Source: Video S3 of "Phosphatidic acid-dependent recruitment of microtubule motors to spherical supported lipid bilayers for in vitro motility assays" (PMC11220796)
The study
The authors coat latex beads with a membrane of chosen lipids (spherical supported lipid bilayers, SSLBs), incubate them with motor-enriched extracts (ATP releasate) from Dictyostelium or rat brain, and test in vitro how adding phosphatidic acid (PA) to phosphatidylcholine (PC) affects motors on the membrane.

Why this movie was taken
It is the PC-only example with rat brain releasate, paired with a PA-containing example. A 500-nm-diameter bead coated with PC is placed by optical trap on an in vitro polymerized microtubule stuck to a coverslip, with 1 mM ATP; for such free-motion recordings the trap is switched off. The assay is viewed by differential interference contrast, so brightness is not a fluorescent reporter. Single panel, acquired at 30 frames per second; 481 frames, about 16 s if every acquired frame was kept. No clock is printed. Scale bar 1 µm.

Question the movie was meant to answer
With the trap off, does the PC-coated bead change position along a microtubule, and if so how does its position change over time?

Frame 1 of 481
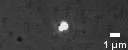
This is a stripped-down model of organelle transport: a latex bead wrapped in a fluid phosphatidylcholine (PC) bilayer stands in for a vesicle, and motors from rat brain releasate can bind that membrane and reach down to a microtubule fixed on the glass. Brain preparations of this kind are known to contain kinesins, most of which walk toward the microtubule plus end, and often dynein, which walks toward the minus end. At 1 mM ATP, fuel should not limit either class, so net motion depends on which motors the membrane recruits, how many engage, and whether opposing teams pull against each other. PC is zwitterionic with no net charge, whereas phosphatidic acid is anionic, so this bead shows what motors do without that acidic lipid.

The cargo is present, but its motor state cannot be read from one frame. It appears as a bright, two-lobed body about 1 µm across, wider than a 500-nm bead. The bead in the paired recording has the same small lobe pointing the same way, so the lobe is most likely made by the DIC optics and not by a second bead or a membrane clump. No microtubule is resolved, so the track's direction and polarity are unknown. Sustained directed travel would indicate motor-driven transport; jitter around one point would suggest a tethered or stalled bead, and irregular wandering a weakly held one.

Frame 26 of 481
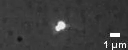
The bead is now moving steadily in one direction, most likely because motors bound to its PC membrane are walking along the unseen microtubule. It advances about 0.3 µm in roughly 0.8 s, near 0.35 µm/s, in small increments with no clear reversal and little sideways wandering. A dark spot on the field stays put, which argues against stage drift. A free 500-nm bead in water would jitter by about a micrometre in any direction over this time, so something is holding this one close to its track.

Brain kinesin-1 often moves at 0.6–0.8 µm/s in saturating ATP, so this pace is modest. Slower motors, opposing motors or tethers to the glass could each explain it, and the neuronal kinesin-2 KIF3AC, for example, walks at only about 0.19 µm/s (PMC7948976). With polarity unknown, kinesin and dynein cannot be told apart.

The bead's unchanged two-lobed outline probably comes from the optics, so it cannot show whether the bead is rolling. PC alone appears to support at least a short run.

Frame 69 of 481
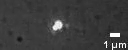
The bead is still being carried the same way, but its motors are now making slower progress. It advances just under 0.3 µm in about 1.4 s, averaging 0.2 µm/s. It begins near its earlier pace, then falls to about 0.1 µm/s for roughly a second, with a brief near-standstill partway, and starts to pick up again at the very end. No clear backward run appears, and the dark spot on the field still does not move.

Water drag cannot explain the slowing: at this speed it loads the cargo with only a few femtonewtons, while single kinesins are known to pull several piconewtons. Opposing motors, weakly bound brain proteins acting as tethers, or brief motor detachments are more likely, but these frames cannot separate them.

The run now totals about 0.6 µm, a distance one kinesin-1 can cover before letting go, so a large motor team need not be invoked.

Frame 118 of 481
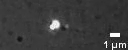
The motors first pull the bead on at a moderate pace, then leave it almost stationary but still held. It covers a little over 0.2 µm in the first 0.8 s or so, about 0.3 µm/s, then creeps only about 0.05 µm in the next 0.8 s. The average of about 0.17 µm/s therefore hides a run and a pause, and motor speed is not simply declining.

As the run ends, the bead swings about 0.2 µm from one side of its path to the other within 0.3 s, and it keeps wandering sideways through the pause. Along the path it shifts by less than a few hundredths of a micrometre, so there is no backward run. A bead with no attachment would diffuse away, so at least one link to the microtubule or glass persists. That makes full detachment unlikely; opposing motors, a motor bound but not stepping, or a snag on the track would all fit. ATP exhaustion does not explain a slowdown that had already been reversed once.

The run now totals about 0.9 µm. A faint line of specks behind the bead roughly follows its path and may be the microtubule, but is too weak to confirm.

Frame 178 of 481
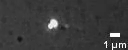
The bead's motors stay nearly stalled for most of this interval, then start walking again in the same direction. Over the first 1.3 s or so the bead gains only about 0.05 µm, a slow creep made mostly in the first 0.4 s, so together with the earlier standstill the pause lasts roughly 2 s. In the last 0.7 s it advances nearly 0.2 µm, about 0.25 µm/s, somewhat below its fastest pace. That equals some 20 kinesin-sized 8-nm steps.

During the stall the bead jitters about 0.03 µm sideways but less than 0.01 µm along its path, so it is held stiffly along the track and loosely across it. The restart shows it had not reached the microtubule end or become permanently stuck. Something held it until forward motors took over, perhaps an opposing motor or weak tether letting go, or a forward motor rebinding. No clear backward run appears, so there is no direct sign of opposing motors winning, though a balanced tug-of-war remains possible.

The run now totals about 1.1 µm, near the typical limit for one kinesin-1, so single and multiple motors both remain plausible.

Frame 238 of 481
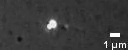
The motors' restart is brief: the bead creeps forward about 0.1 µm, mostly in the first 0.7 s, then stalls again for the remaining 1.3 s or so. The average of roughly 0.05 µm/s is far below the earlier runs, and tiny back-and-forth shifts during the stall are no larger than its jitter, so they do not show a reversal.

This second stall makes one isolated snag on the track less likely as the full explanation. The transport is stop-and-go, as expected if few forward motors are engaged on the PC membrane and weak tethers or opposing motors repeatedly check them. A motor might also slip in the fluid bilayer while stepping, as proposed for the slowed transport by membrane-anchored kinesin-1 in gliding assays (PMC6610617), but lipid flow cannot be seen here.

The bead wanders sideways by about 0.15 µm and comes most of the way back, so it remains linked to the microtubule or glass. Total travel is about 1.2 µm, still without a clear backward run.

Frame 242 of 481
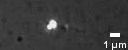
The bead stays stalled: over about 0.13 s, its motors produce no measurable progress along the path. It shifts sideways by a little under 0.1 µm in one frame and drifts most of the way back over the next two, which fits thermal jitter on a short, flexible link better than motor stepping.

A free bead of this size would typically wander several tenths of a micrometre in this time, so the return supports continued attachment to the microtubule or glass. The link could be a stalled motor, a motor held back by an opponent, or a passive protein tether; its identity cannot be read here.

At the bead's earlier best pace it would have covered about 0.05 µm, roughly six 8-nm steps. Along the path it jitters by less than 0.01 µm, so such an advance would show, and at most about one net step could be hidden. The interval is still too short to say how long stepping has stopped. Total travel remains about 1.2 µm.

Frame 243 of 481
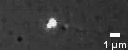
Over this single frame (about 0.03 s), the bead swings roughly 0.14 µm sideways and only about 0.04 µm forward, while the fixed dark spot stays put. Motors walking are an unlikely cause: this would take about 4 µm/s, several times kinesin-1's usual speed, and mostly in the wrong direction. A thermal kick on a flexible link is more likely, since even one motor or protein tether could let the bead swing this far. Release of one of several links could also give it more room to move, and would fit the small forward gain.

The shift is about the size of the largest earlier sideways jumps, which reversed, so it is not yet evidence of lost attachment. A free 500-nm bead would typically move about 0.2 µm per axis in this time, so one frame cannot separate tethered swing from the start of detachment. The bead's comb-like edge suggests the camera caught it in mid-swing. Total travel remains about 1.2 µm.

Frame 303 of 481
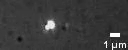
The bead is still held. The sideways swing is more than half undone within one frame and gone in about 0.1 s, so it was an excursion on a link, not the start of detachment. While swinging back, the bead keeps a short forward advance of about 0.07 µm made in the first 0.3 s, then stalls again, creeping only another 0.07 µm or so in the remaining 1.7 s, about 0.04 µm/s. A brief release followed by renewed restraint would explain this small hop; no backward run appears.

The size of the swing is within reach of a motor-sized link: geometrically, a tether about 80 nm long, roughly kinesin-1's length, would let a 500-nm bead reach about 0.2 µm to either side. Through most of the stall, however, the bead jitters only about 0.03 µm sideways and less than 0.01 µm along the path. A single slack tether should let it move about equally both ways, so either two or more links spaced along the track or one taut link probably hold it. Total forward travel is now about 1.3 µm.

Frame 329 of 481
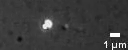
The motors are walking again and carry the bead about 0.28 µm farther in the same direction in roughly 0.9 s, near 0.3 µm/s. The advance is uneven: about 0.25 µm/s at first, then a surge of about 0.1 µm in 0.1 s with a sideways flick just after, then about 0.25 µm/s again. The surge is faster than kinesin-1 usually walks, so a restraint probably let go and the bead relaxed toward its leading motors. This ends more than 3 s of near-stall broken by only one small hop, so the forward motors were held back or disengaged rather than lost. A forward motor rebinding could also have restarted the run.

A faint line behind the bead, extended forward, passes close to the bead's path. That strengthens the case that it is the microtubule, though its polarity is still unknown.

Total travel is about 1.6 µm, beyond a typical single kinesin-1 run of about 1 µm (PMC4453223). This leans toward more than one motor, or a tether that allows rebinding, but a long single-motor run is not excluded.

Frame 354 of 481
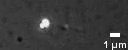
The motors now keep the bead moving without a clear pause, extending the restart into a sustained run. It advances about 0.28 µm in the same direction in roughly 0.8 s, near 0.33 µm/s, in fairly even increments.

This is close to the bead's first run and a little above the second, but its restart after the first long pause reached only about 0.2–0.25 µm/s. The moving pace therefore varies between runs, and no single fixed stepping speed stands out. If each step is 8 nm, the engaged motors are now making about 40 net steps per second, roughly half of kinesin-1's usual rate. A load that varies, from weak tethers, opposing motors or motors slipping in the fluid membrane, could give this spread; so could changes in which motors are engaged.

Sideways shifts stay under about 0.1 µm, so the cargo remains linked to its track. Total travel is about 1.9 µm, still without a clear backward run.

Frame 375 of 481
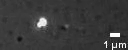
The motors keep pulling the bead in the same direction and speed up. It advances about 0.27 µm in 0.7 s, near 0.4 µm/s. The first half includes a momentary hesitation and averages under 0.3 µm/s, while the second half reaches about 0.5 µm/s, a difference well above the bead's small jitter along the path. That burst approaches kinesin-1's usual speed, so any restraint was probably light just then. The bead also drifts about 0.1 µm to one side while it accelerates, as it might if its links to the track were changing.

Since the long near-stall, the cargo has covered about 0.8 µm in 2.4 s, its longest nearly uninterrupted run so far. The forward motors can therefore work steadily on the PC membrane once whatever restrained them is gone. That fits intermittent tethers or opposing motors better than a permanent defect in the motors or their membrane attachment.

Total travel is nearly 2.2 µm. If single-kinesin runs average 1 µm with an exponential spread, only about one in nine would reach this far, so several motors are favoured but not proven.

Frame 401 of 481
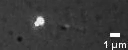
The motors slow partway through this run, and the bead then jumps forward. It first advances only about 0.1 µm in 0.8 s (near 0.15 µm/s), then gains roughly 0.15 µm along its path within the last two frames, about 0.07 s, with a smaller sideways shift.

That jump would need over 2 µm/s, or close to 300 steps of 8 nm per second, far faster than kinesin-1 walks. Ordinary stepping alone is therefore unlikely. A restraining tether or opposing motor may have let go, so the bead relaxed toward the leading motors, or the bead may have swung thermally on its link. The bead's comb-like edge one frame earlier suggests the camera caught it in mid-jump, so the move was probably real and quick, and not slow stepping shown late.

Because the jump ends on this frame, whether the gain holds is not yet known. The interval's average is about 0.3 µm/s, but it hides a crawl and a jump. Total travel is about 2.4 µm without a clear backward run.

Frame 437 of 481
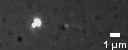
The motors carry the bead farther the same way, and the forward gain from the jump is kept, which weakens the thermal-swing explanation and fits better with a restraint letting go. The bead covers about 0.27 µm in 1.2 s. It crawls at near 0.1 µm/s for the first 0.4 s, then darts about 0.1 µm forward in roughly 0.15 s while swinging about 0.12 µm sideways, and then moves on at under 0.2 µm/s.

The sideways swing undoes a drift to the other side that had built up over the previous second. The bead thus returns to about the line it followed before that drift. Being held off to one side during a crawl, then springing forward and back into line, is what release of an off-axis tether or second link would produce; a thermal swing alone would not be expected to keep the forward gain.

After the swing the bead lies about 0.2 µm from a straight extension of the faint line behind it, within reach of a motor-linked bead, so the line is still plausible as the track. Total travel is about 2.7 µm with no clear backward run.

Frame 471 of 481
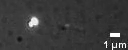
The motors keep the bead moving the same way, so the slower movement at the end of the last interval did not become another stall. For most of this interval it travels at a little over 0.2 µm/s, with a hesitation of about 0.2 s midway, then springs forward by about 0.07 µm in the last two frames with a small sideways flick. Together it gains about 0.3 µm in 1.1 s. Its pace is below the earlier run, so some restraint may persist without stopping it.

The bead's sideways offset from the faint line stops growing, and its heading again runs roughly parallel to that line. This keeps the line plausible as the microtubule.

Total travel is now about 3.0 µm in nearly 16 s, so pauses pull the overall average down to about 0.19 µm/s. With a 1 µm mean run, roughly one in twenty single-kinesin runs would reach this far, which strengthens the case for several motors or tether-assisted rebinding. PC without phosphatidic acid therefore supports long, one-way but intermittent transport in this example; motor identity remains unresolved.

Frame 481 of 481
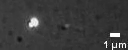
The bead is barely moving as the recording ends, yet its motors or other links still hold it near the track. Its last forward spring partly relaxes, with about 0.03 µm of recoil in one frame, and over the last 0.33 s it makes no net forward progress, where a moving pace of about 0.2–0.3 µm/s would have added roughly 0.1 µm. It shifts sideways by about 0.07 µm in the first tenth of a second and then only jitters, which fits thermal motion on its link. A free bead would typically wander several tenths of a micrometre in this time, so detachment is unlikely. The interval is too short to tell a new stall from a brief hesitation.

Because the bead is still attached, the total of about 3 µm is a minimum run length, cut off by the end of the movie. The PC membrane thus carried one-way, stop-and-go transport with no clear reversal, most likely by several motors with intermittent restraint. Whether that restraint is tethers or opposing motors, and whether kinesin or dynein drives the motion, cannot be decided here. The effect of PA requires the paired example.

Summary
This system rebuilds vesicle transport from a few parts: rat brain motors bind a fluid PC bilayer on a latex bead, step along a glass-bound microtubule using ATP, and pull the bead with them. Only the bead is clearly seen; motors and track are inferred.

The bead travelled one way, about 0.9 µm by 3.9 s, slowing and pausing on the way. It was nearly stalled from about 3.1 to 5.2 s, restarted briefly, then barely advanced from about 6.6 to 10.1 s apart from a small hop near 8.1 s. From then on it moved for most of the time, reaching nearly 2.2 µm by 12.5 s and 3.0 µm by 16 s, when it was hesitating but still held.

Moving phases ran at about 0.2–0.5 µm/s, with the longest run near 0.33 µm/s, whereas the overall average was 0.19 µm/s. Three forward surges of about 0.1–0.15 µm, each lasting about 0.15 s or less, were too fast for ordinary kinesin-1 stepping and kept their gain. Forward motors therefore probably kept their ability to step and were intermittently restrained or disengaged. Times assume every acquired frame was kept at 30 per second.

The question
Yes, the PC-coated bead changes position. It moves about 3.0 µm in one direction, in runs broken by near-stalls, without a clear reversal. Frames 1, 178, 303, 375 and 481 show this: about 1.1 µm gained by frame 178, only 0.3 µm more by 303, then nearly 1.7 µm by the end. Fixed marks, including one uncovered at the bead's starting place, argue against stage drift.

The movie answers clearly for displacement and its timing, but only partly for travel along a microtubule, because the track is at best a faint line behind the bead, with a weaker continuation under part of the path it has left, and its polarity is unknown. The trap's state is not visible, and one bead cannot show PA's effect.

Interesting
1. The bead restarted after each long pause, and some runs included sudden forward surges. Removable restraint, from opposing motors or passive tethers, could alternate with freer stepping. The pauses and surges are clear; the cause is a guess. Opposing motors are not required: vesicles carried by purified dynein complexes alone also paused often, and adding a kinesin increased the pausing (PMC10662051). Polarity-marked microtubules, with kinesin or dynein inhibited or depleted, would test it.

2. While stalled, the bead jittered about 0.03 µm sideways but less than 0.01 µm along its path. One slack tether should let it move about equally both ways, so several links spaced along the track, or one taut link, probably hold it. Confidence is moderate for stiff holding along the track, low for the number of links. The two-lobed outline cannot test this by showing rotation, since the paired bead has the same lobe at the same angle, as expected from DIC. Dilute the motors and measure the jitter, and track beads with a fluorescent mark to see rolling.

3. The run outlasted a typical single kinesin-1 run of about 1 µm (PMC4453223), at roughly half that motor's usual speed even when moving. Several motors, perhaps gathered by diffusion in the bilayer, or tether-assisted rebinding could explain the distance; motor slippage in the fluid membrane, proposed for membrane-anchored kinesin-1 (PMC6610617), or a slower motor could explain the pace. Confidence is moderate for more than one link, low for the mechanism. Measure many run lengths against motor dose, record stall forces in the trap, and compare fluid with gel-phase PC.

